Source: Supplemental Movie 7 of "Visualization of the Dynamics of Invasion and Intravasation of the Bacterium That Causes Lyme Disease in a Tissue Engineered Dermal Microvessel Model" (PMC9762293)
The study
The authors line a channel about 150 µm wide in type I collagen matrix with human dermal microvascular endothelial cells, perfuse it with medium (about 4 dyne cm−2), inject GFP-labelled Borrelia burgdorferi (B31-A3 strain) into the matrix to mimic a tick bite, and film how the bacteria move and interact with the vessel.

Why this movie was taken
It is one of several close-up examples of a single bacterium at the boundary between matrix and endothelium. Green is GFP in the bacteria; no separate endothelial colour is evident in the frames seen. It is a single panel, taken on a swept-field confocal microscope (20×) at the vessel's equatorial plane, 24 or 48 h after inoculation (which is not stated for this movie). Arrows added by the authors mark the bacterium of interest. Frames are 1 s apart; the printed clock (mm:ss) runs from 00:00 to 02:02. Scale bar 25 µm. Which side of the field is lumen is not labelled.

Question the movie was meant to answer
How does an individual bacterium behave at the vessel wall, and over what time?

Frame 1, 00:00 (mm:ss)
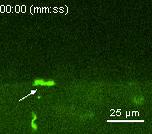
Borrelia burgdorferi is a long, thin spirochete that swims without external flagella: motor-driven filaments in its periplasm turn against the cell cylinder and send bending waves along the body, letting it push through collagen that would stall many other bacteria. To spread from a tick bite it must cross the dermal matrix, then pass the endothelium into the blood (intravasation). Here that barrier is a perfused endothelial monolayer on collagen, and the movie asks whether one spirochete at this wall stays, slides along it, turns back or crosses, and how fast.

The arrowed bacterium begins at the boundary, its roughly 15 µm body lying along the wall rather than pointing across it. The side holding the other bacteria and the stronger background is probably the matrix, with haze from out-of-focus spirochetes and collagen, and the darker, apparently empty side is probably lumen. If so, the cell has reached the endothelium but has not visibly entered the vessel; whether it lies beneath, between or upon endothelial cells cannot be resolved. Deeper in, a second spirochete shows the wavy body shape and lies nearly perpendicular to the wall. The small spot could be a spirochete seen end-on or a fragment. One frame cannot distinguish attachment from swimming.

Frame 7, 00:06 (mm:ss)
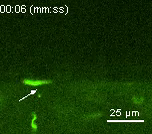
The spirochete at the wall is actively bending rather than lying passively stuck, yet it makes little net progress. Over the first three seconds it bunches to roughly 10 µm, with one part briefly tilting a few micrometres toward the probable lumen at 00:02. It settles back along the boundary, then between 00:05 and 00:06 straightens to about 20 µm, one end shooting some 7 µm along the wall while the other hardly moves. The earlier 15 µm was therefore a partly folded or out-of-plane length.

In swimming *Borrelia*, motors at the two poles must turn in opposite senses to drive translation; when they turn alike, the cell flexes in place. Such a flex followed by a run attempt fits here, as does a cell held at one point by adhesion or a tight gap, and flow could contribute if it is exposed. The tilt is too brief to call crossing. The deeper spirochete keeps its shape and position, so sample drift cannot explain this, and that cell is probably trapped or inactive.

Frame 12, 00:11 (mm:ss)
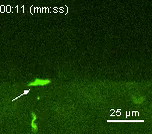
The spirochete is now shuttling back and forth along the wall instead of flexing around a fixed end. Between 00:06 and 00:08 both ends advance the same way, the rear by about 7 µm, as the body shortens to 15–17 µm. By 00:09 the rear is back and the cell spans about 21 µm; it then bunches forward and, from 00:10 to 00:11, shifts back whole by about 3 µm. Net displacement is under 2 µm. This weakens the idea of firm anchoring at one pole, though loose or mid-body adhesion remains possible. Repeated swimming reversals probably drive it: in mouse skin *Borrelia* reaches about 4 µm/s and often reverses every few seconds [PMC2408724], while steady flow alone would not reverse.

From 00:07 one end rides 1–1.5 µm toward the probable lumen, and at 00:11 the mid-body humps that way, probably a bend or fold. The cell stays at the boundary, so this is not crossing. The deeper spirochete remains still, while a faint out-of-focus neighbour dims from 00:07 and is gone by 00:10, probably by swimming out of the plane.

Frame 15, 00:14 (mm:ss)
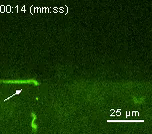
The spirochete abruptly reverses and unfolds along the wall. Until 00:13 it is compact and about 15 µm long: it advances some 3 to 4 µm by 00:12, then pauses with one end tilted toward the probable lumen. Within the next second that end pulls back about 12 µm, while the opposite end shoots more than 20 µm the other way and leaves the field.

At least 26 µm of cell is now visible, so my earlier 20–21 µm was still a partly folded length, unless motion blur or a joined dividing pair lengthens it. The body is thinner and dimmer, as expected if overlapping GFP-filled folds have spread out.

A leading end this fast outpaces known *Borrelia* swimming, so uncoiling, perhaps helped by flow, probably adds to propulsion. The remaining end hooks toward the matrix, possibly a contact point or merely a trailing bend. The cell still follows the boundary, without visible crossing, and the deeper spirochete remains still.

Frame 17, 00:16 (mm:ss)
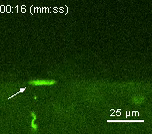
The spirochete reverses again and gathers itself back along the wall, undoing the excursion almost completely. By 00:15 the end that left the field has returned, so at least 10 µm of retraction took under a second, while the hooked end advances about 7 µm. The leading 10 µm is thick and bright with GFP while the trailing part is thin and dim, as expected if the body is folding or coiling at the front and drawing in its tail, although blur or defocus could dim the tail too. By 00:16 the cell is evenly thick, about 18 µm long, and the leading end is nearly back where it was at 00:13.

The hook therefore was not a lasting anchor. This return weakens steady flow as the driver and favours reversal of the periplasmic motors, probably with elastic recoil of the stretched body; a transient tether could contribute. The cell still follows the boundary, without visible crossing, and the deeper spirochete stays still.

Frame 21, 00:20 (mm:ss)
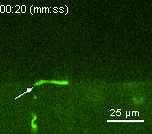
The spirochete backs up slowly, then reverses and advances by first gathering its rear and then extending its front. From 00:16 to 00:18 the whole cell slips about 3 µm toward the side it dashed to at 00:14, at only 1–2 µm/s. By 00:19 it has turned around: the rear end moves up about 8 µm and the front about 4 µm, compacting the body to roughly 15 µm. By 00:20 the front runs on another 7 µm while the rear barely moves, so the cell lengthens to about 23 µm and its middle thins, again as expected if overlapping folds open out.

The rear bends slightly toward the probable matrix at 00:19 and 00:20 and holds its place, so it may briefly grip collagen or the endothelium and give the front something to extend against. Drag on a flexing cell could look the same. Reversal of the polar motors probably sets the direction. The cell still tracks the boundary without visible crossing, and the deeper spirochete stays still.

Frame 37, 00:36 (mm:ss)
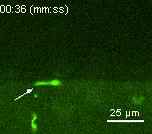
The spirochete now works around one nearly stationary end, so its shuttling has given way to folding and unfolding in place. The end beside the arrow, which bent toward the probable matrix at 00:20, stays within about 1 µm at every recorded second, while the opposite end draws back. The body shortens from 23 µm to about 20 µm with a shallow wave at 00:23, then to about 15 µm by 00:25, with most GFP packed into 9 µm beside the held end. It re-extends in small back-and-forth steps to about 18–20 µm by 00:33, and the thick, bright part is now at the free end.

This relocation suggests that the fold or coil travels along the body, probably driven by the periplasmic motors. The steady end revives the idea of a temporary adhesion or tight gap. At 00:28 a haze flashes for one second 6 to 7 µm into the probable lumen, and a much fainter veil lingers there to about 00:36. It could be an out-of-focus part of this cell, which would help account for its missing length, or another bacterium; it does not establish crossing. The deeper spirochete stays still.

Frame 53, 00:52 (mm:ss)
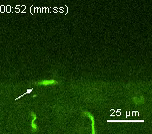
The spirochete stays tethered, or wedged, at the arrow-side end while the rest of its body repeatedly folds and unfolds, until about 00:50, when that hold begins to give. At 00:39 the cell is about 18–20 µm long with GFP packed at both ends. By 00:41 the free end has shot out along the wall, slightly toward the probable matrix, giving a thin, dim body of roughly 30 µm, opposite to the 00:14 dash; within one more second it has recoiled to about 17 µm. Smaller folds and extensions of 2–3 µm follow.

Extensions both ways argue against flow alone and fit alternating motor-driven flexing with elastic recoil. The held end has kept its place for about 30 s, but at 00:50 it moves 2 µm inward, at 00:51 it pushes about 5 µm back past its old position, and by 00:52 it is drawn in again to a faint tip. The adhesion or tight gap was therefore temporary. No crossing is visible.

Another spirochete enters from deeper in the probable matrix at 00:49 and advances about 8 µm toward the wall in 3 s, its leading end swinging sideways, probably probing collagen. The previously seen deep cell stays still, so its immobility is individual, not general.

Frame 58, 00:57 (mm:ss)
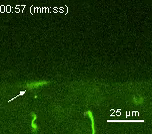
With its hold gone, the spirochete moves along the wall in two steps, front first and then rear, like an inchworm. From 00:52 to 00:54 the formerly steady end beside the arrow pushes out about 6 µm, lengthening the body to about 21 µm, while the opposite end draws in only about 2 µm. The cell pauses until 00:56, then draws that rear end in by about 5 µm within a second, for a net shift of about 6 µm. This is its first step away from the place where it had been held for half a minute, which confirms that the adhesion or tight gap there was reversible.

The leading end now dips 1–2 µm toward the probable matrix, away from the lumen. The compact body is also dimmer than at 00:52, the opposite of what overlapping folds should give, so it is probably tilting out of focus and some shortening may be apparent.

The newcomer's tip bends sideways, pushes about 7 µm toward the wall at 00:54, then withdraws by 00:55 with no lasting advance, probably probing the collagen for a path. The other deep cell stays still.

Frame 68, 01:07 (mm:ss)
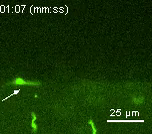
The spirochete folds up, doubles over, then unfolds farther along the wall, continuing the advance in its previous direction. From 00:59 to 01:02 most of its GFP is packed into 6 to 8 µm at the rear while the arrow-side end is dim, and at 00:58 and 01:03 the whole compact cell dims, supporting the idea that much of it is tilting out of the focal plane. At 01:04 it forms a hairpin, with one limb along the wall and the other dipping about 5 µm toward the probable matrix; by 01:05 that limb is gone. By 01:07 the front lies about 9 µm farther on than at 01:05, with a bright knot, probably a coil, just behind a dim tip, trailing a thin tail.

The cell is probably bending by motor reversal and may be testing gaps in the collagen beneath the endothelium, but the dip is too brief to call re-entry. The knot bulges slightly toward the probable lumen without visible crossing.

The newcomer hovers with its tip bending until 01:06, then backs off about 6 µm within a second, so its probing failed here. The other deep cell keeps its place and its zigzag shape unchanged, so whether it is trapped, inactive or dead stays open.

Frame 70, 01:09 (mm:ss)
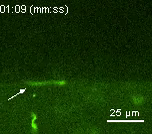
The spirochete uncoils, then reverses and slides as a nearly straight rod, so for once its whole body translates along the wall. By 01:08 the knot has opened, mostly rearward, giving about 28 µm of cell. This supports the folded-body reading and suggests that 26 to 30 µm is close to its full length. By 01:09 both ends have shifted roughly 12 to 13 µm back the way it came, undoing the recent advance, and the new leading end is brightest, perhaps where a bend is forming.

Motor reversal probably sets the direction. About 12 µm/s is well above the 4 µm/s reported for *Borrelia* in skin, but spirochetes reciprocating while partly stuck in vessel walls in mice reached about 10 µm/s [PMC2408724], so motility plus release from a hold could nearly account for it without flow. A cell freely exposed at this shear should be swept away much faster, which favours a sheltered or tethered one. No crossing is visible.

The newcomer folds its tip into a hook at 01:08 and by 01:09 leaves only faint haze, probably having swum out of focus or deeper. The other deep cell stays put.

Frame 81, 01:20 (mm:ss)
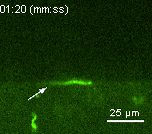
The spirochete resumes the direction of its 01:09 slide after a one-second reversal, advancing by folding, paying out and then springing open. At 01:10 both ends step back 3–4 µm and GFP bundles at the arrow-side end; by 01:11 the rear has drawn in about 12 µm, giving a cell of roughly 20 µm with its GFP at the front. From 01:13 to 01:16 this becomes a 5 to 6 µm knot that creeps forward at 1 µm/s or less, trailing a dim tail. At 01:17 the knot opens completely: the whole cell is a thin, dim rod about 30 µm long reaching some 7 µm farther back. A second later it is knotted at the front again. By 01:20 it has opened a second time, now forward: the front is about 13 µm farther on, the rear has followed, and the cell again spans about 29 µm.

Motor-driven coiling plus elastic release probably produces these slow-then-fast cycles, and since the coil opened backward once and forward once, neither a steady hold at the rear nor steady flow sets the direction alone. A faint haze over the knot toward the probable lumen may be an out-of-focus loop, and no crossing is visible. The other deep cell stays put, while the small nearby spot shifts about 2 µm, so it is probably a loosely held fragment or end-on cell.

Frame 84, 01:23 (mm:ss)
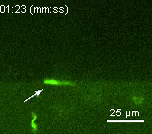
The spirochete reverses yet again: it slides back along the wall in one fast step, then folds up at its new front. At 01:21 the rear of the 01:20 run draws in 3 to 4 µm at most while the front barely moves, leaving about 26 to 29 µm of cell with most GFP near that front. By 01:22 both ends have shifted 7 to 10 µm the opposite way at nearly constant length, so the whole body translates. By 01:23 both ends draw in by about 3 µm, shortening the cell to roughly 21 µm, and most GFP now lies in 9 µm at the arrow-side end.

A switch in the polar motors probably reverses the run, and the front then folds or coils as they fall out of step or it meets resistance; the dim tail could also be slightly out of focus. Fast slides in both directions further weaken steady flow as the main driver. The cell stays at the boundary without visible crossing, and the other deep cell does not move.

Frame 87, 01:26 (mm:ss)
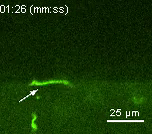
The spirochete continues its latest run by springing open the fold at its front, then pulling up its rear. By 01:24 the leading end has shot about 9 µm along the wall while the rear barely moves, so the cell lengthens from 21 to about 30 µm and its bright front thins, as expected if the 01:23 bundle was mostly folded body. By 01:25 the rear draws in about 3 µm while the front gains only about 1 µm, and by 01:26 both ends have stalled.

The stalled cell still flexes: its leading part dips about 2 µm toward the probable matrix at 01:24, its mid-body arches toward the probable lumen at 01:25, and it flattens to a shallow S by 01:26. The bend seems to shift rearward, as motor-driven waves do in forward-swimming *Borrelia*, but these beat several times a second, too fast to follow here. Elastic unfolding probably added to the dash. No crossing is visible, and the other deep cell stays put.

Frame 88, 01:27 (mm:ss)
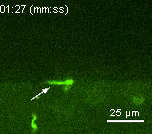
The spirochete ends its stall by reversing and doubling over at what had been its rear. Within one second the former leading end, beside the arrow, pulls back about 11 to 12 µm while the opposite end gains at most 3 µm, so the span along the wall falls from about 28 to about 18 µm. GFP is now concentrated in a bright knot 5 to 6 µm long at that far end, and a dim limb dips about 6 µm from it toward the probable matrix. Knot and limb together could hold the missing length, as in the 01:04 hairpin.

That far tip already slanted faintly toward the matrix at 01:26, so it may have been caught in collagen or adhering there, making the body pile up against it as the polar motors switched. A freely flexing cell, or another spirochete slightly out of focus, could give the same picture. No crossing is visible, and the other deep cell stays put.

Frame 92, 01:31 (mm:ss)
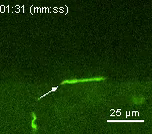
The spirochete gathers itself into a compact fold, then springs open and probably pushes its front through into the lumen. By 01:28 the arrow-side end has drawn in another 6 to 7 µm and the opposite end has gained about 3 µm, leaving a thick, bright body 15 µm long. The dim limb toward the probable matrix stays in place but fades, and is gone by 01:29. The cell then pauses, pays out about 5 µm at its front by 01:30, and by 01:31 shoots that end another 13 µm while the rear follows by 3 to 4 µm. The thin body again spans about 30 µm, so the missing length was probably folded, perhaps partly in the limb.

This extension differs from the earlier ones, which lay flat along the wall. From 01:30 the front lifts off the boundary, and by 01:31 the body slopes steadily from its arrow-side end, still on the wall, to a far end 2.5 to 3 µm into the probable lumen. That is what a cell emerging through the endothelium should look like: in the authors' labelled companion movies, spirochetes appear on the luminal face and stretch out along it within a second or so. Motor-driven flexing with elastic recoil probably starts the dash, and flow may pull out the part that has emerged. The endothelium is unlabelled here, so the passage itself is inferred. The other deep cell stays put.

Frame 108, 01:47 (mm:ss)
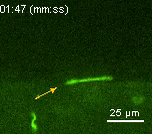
The spirochete makes one last excursion, then stops, stretched out from a single end on the wall, its longest quiet spell so far. At 01:33 it is about 33 µm long, with its far end 3 to 4 µm into the probable lumen. By 01:35 the whole cell has slid back 6 to 8 µm and its near 10 µm lie flat on the boundary, so it is still motile. By 01:38 both ends have shifted 7 to 9 µm the other way, and from 01:39 to 01:47 it stays within about 1 µm, nearly straight and 32 to 33 µm long. That is probably its full length, slightly above my earlier 26 to 30 µm, though a joined dividing pair remains possible.

Only the arrow-side end touches the wall; the rest rises evenly to about 3 µm above it. This fits one tethered end with the body drawn out by flow rather than adhesion along its length. A second arrow, added from 01:36, marks the authors' reading: one end tethered, the whole bacterium across and exposed to flow. In living mice, stationary *Borrelia* lie along the flow with the more firmly attached end upstream [PMC2408724]. Folding and reversals cease here, so drag probably now overrides flexing, although paused motors could add. Surface adhesins such as fibronectin-binding BBK32, which mediates early vascular contacts in mice [PMC10434219], could form the hold. The crossing itself is inferred, not resolved. The other deep cell stays put.

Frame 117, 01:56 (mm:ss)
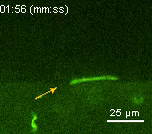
The tethered spirochete stays almost motionless until 01:53, so its quiet spell lasts about 14 s in all, and then its hold slips once and catches again. By 01:54 both ends have shifted about 3 µm away from the arrow, the way the free body points and so probably downstream, while the cell stays 32 to 33 µm long; it then holds to 01:56. Body and anchor move together without folding or stretching, which fits a tethered end dragged to new bonds: a few weak contacts that let go and re-form under drag. A brief burst of the motors could look the same.

In mouse vessels, *Borrelia* dragging along endothelium often slows, stops and then moves on in the direction of blood flow [PMC2408724]. A single slip only resembles this, and flow itself is not visible here.

After slipping, the near end still meets the wall, the body bows gently toward the probable lumen and its outer half levels off about 3 µm above the boundary, as a flexible rod lying along a current would, or as weak flexing could produce. The other deep cell stays put, so this is not sample drift.

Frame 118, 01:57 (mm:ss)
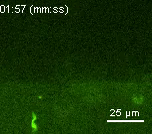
The spirochete's last hold fails and it leaves the wall abruptly: all 32 to 33 µm of it vanishes between 01:56 and 01:57. The other deep cell stays bright and sharp, so neither a focus shift nor general bleaching explains this. To exit within the imaged plane, the bacterium would have had to travel at least about 50 µm in a second, far beyond *Borrelia* swimming, even the 10 µm/s seen in reciprocating cells in mouse vessel walls [PMC2408724].

Luminal flow probably swept it off; at this shear, medium a micrometre from the wall should move at hundreds of µm/s, and faster still at the height of its free end. The straight, still posture and the single slip at 01:54 then look like a tethered cell losing its bonds one by one. The authors' labelled companion movies show the same ending: spirochetes that have emerged onto the luminal face and stretched out there disappear between one frame and the next. A rapid move out of the plane is possible, though no clear haze replaces it. This departure supports the view that it was already in the lumen, probably since about 01:31. The small spot was probably hidden by the authors' arrow, so it is not a remnant.

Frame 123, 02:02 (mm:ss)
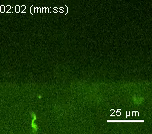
The spirochete does not come back to the wall, and the scene is otherwise unchanged through 02:02, when the movie ends. For a minute and a half its excursions along the wall were undone or reversed, and the dash that carried one end out of view at 00:14 came back within a second. Five seconds without any trace therefore favours a lasting departure, as expected if flow carried it off through the lumen. An out-of-plane escape remains possible, although no new haze develops at the wall or on the probable luminal side.

The other deep cell keeps its zigzag shape and place, and the small spot stays within about 1 µm, so the imaged plane has held.

For this bacterium, then, crossing was prolonged and indirect: about 90 s of shuttling, folding and temporary holds at the matrix–endothelium boundary, a dash at 01:31 that lifted its front into the probable lumen, about 20 s stretched out from a tethered rear, then departure in under a second. Intravasation is the best explanation and is also the authors' reading, but the gap it used was never seen.

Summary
*Borrelia burgdorferi* swims by turning periplasmic filaments against its cell body, and it must pass dermal collagen and endothelium to reach the blood. Here one GFP-labelled spirochete worked along the matrix–endothelium boundary for about 90 s, while a deeper cell kept its place. From 00:00 to 00:20 it flexed and shuttled, with one rapid excursion at 00:14. From about 00:20 to 00:50 one end held nearly still while the rest folded and extended, probably through temporary adhesion or wedging. It then let go, inched along the wall, doubled over (01:04), slid as a nearly straight rod (01:09) and reversed repeatedly, including a fold at 01:27. Motor switching and elastic unfolding probably drove these cycles. At 01:31 it sprang open and, for the first time, its front rose 2.5 to 3 µm into the probable lumen. After one last backward slide (01:35), it lay stretched and almost still from 01:39 to 01:53, 32 to 33 µm long, with only its rear end on the wall. It slipped about 3 µm by 01:54, vanished between 01:56 and 01:57, and had not returned by 02:02. Luminal flow probably carried it away.

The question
The movie answers it well for one cell. This bacterium did not cross on contact: it spent about 90 s moving both ways along the boundary (00:20, 01:09 and 01:27 are examples), with reversals taking about a second and holds lasting up to half a minute. It then probably emerged into the lumen at about 01:31, stayed tethered by its rear, and detached in under a second (01:56 to 01:57). The authors read it the same way, marking the cell from 01:36 as fully transmigrated, held by one end and exposed to flow. In their labelled companion movies, emerging spirochetes also stretch along the luminal face and then vanish between frames. However, the endothelium is unlabelled here, so the lumen side, the exact crossing time and the route are inferred. Movement out of the plane remains possible. One cell cannot give typical times, and its arrival was not filmed.

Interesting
First, crossing did not end the encounter: the rear stayed attached for about 20 s and slipped once before letting go. In living mice, stationary *Borrelia* likewise point their firmer end upstream [PMC2408724]. Tethering by one end is fairly secure; bond failure under flow is a moderate-confidence guess. Filming faster with labelled endothelium and tracer beads, while varying shear and comparing adhesin mutants such as BBK32-deficient cells, would test it.

Second, the cell's visible length repeatedly changed from about 15 to 30 µm or more, often through slow compaction and sudden extension, and the extension at 01:31 was the one that lifted into the lumen. Escaping mouse vessels, *Borrelia* also reciprocates for minutes with little net progress, then bursts out [PMC2408724]. Folding with elastic release could help a cell force a gap. I am fairly confident of folding but unsure of its function; out-of-plane tilt or a dividing pair could contribute. Fast volumetric imaging, and comparison with motility mutants and flow-off vessels, would separate these.

Third, the deeper cell kept both position and shape throughout, while a newcomer probed and withdrew (00:49 to 01:09). Local collagen pores may trap some cells and turn others back. Confidence is low, since the still cell could be inactive or dead. Collagen reflection imaging, varied gel density and a viability dye would test this.

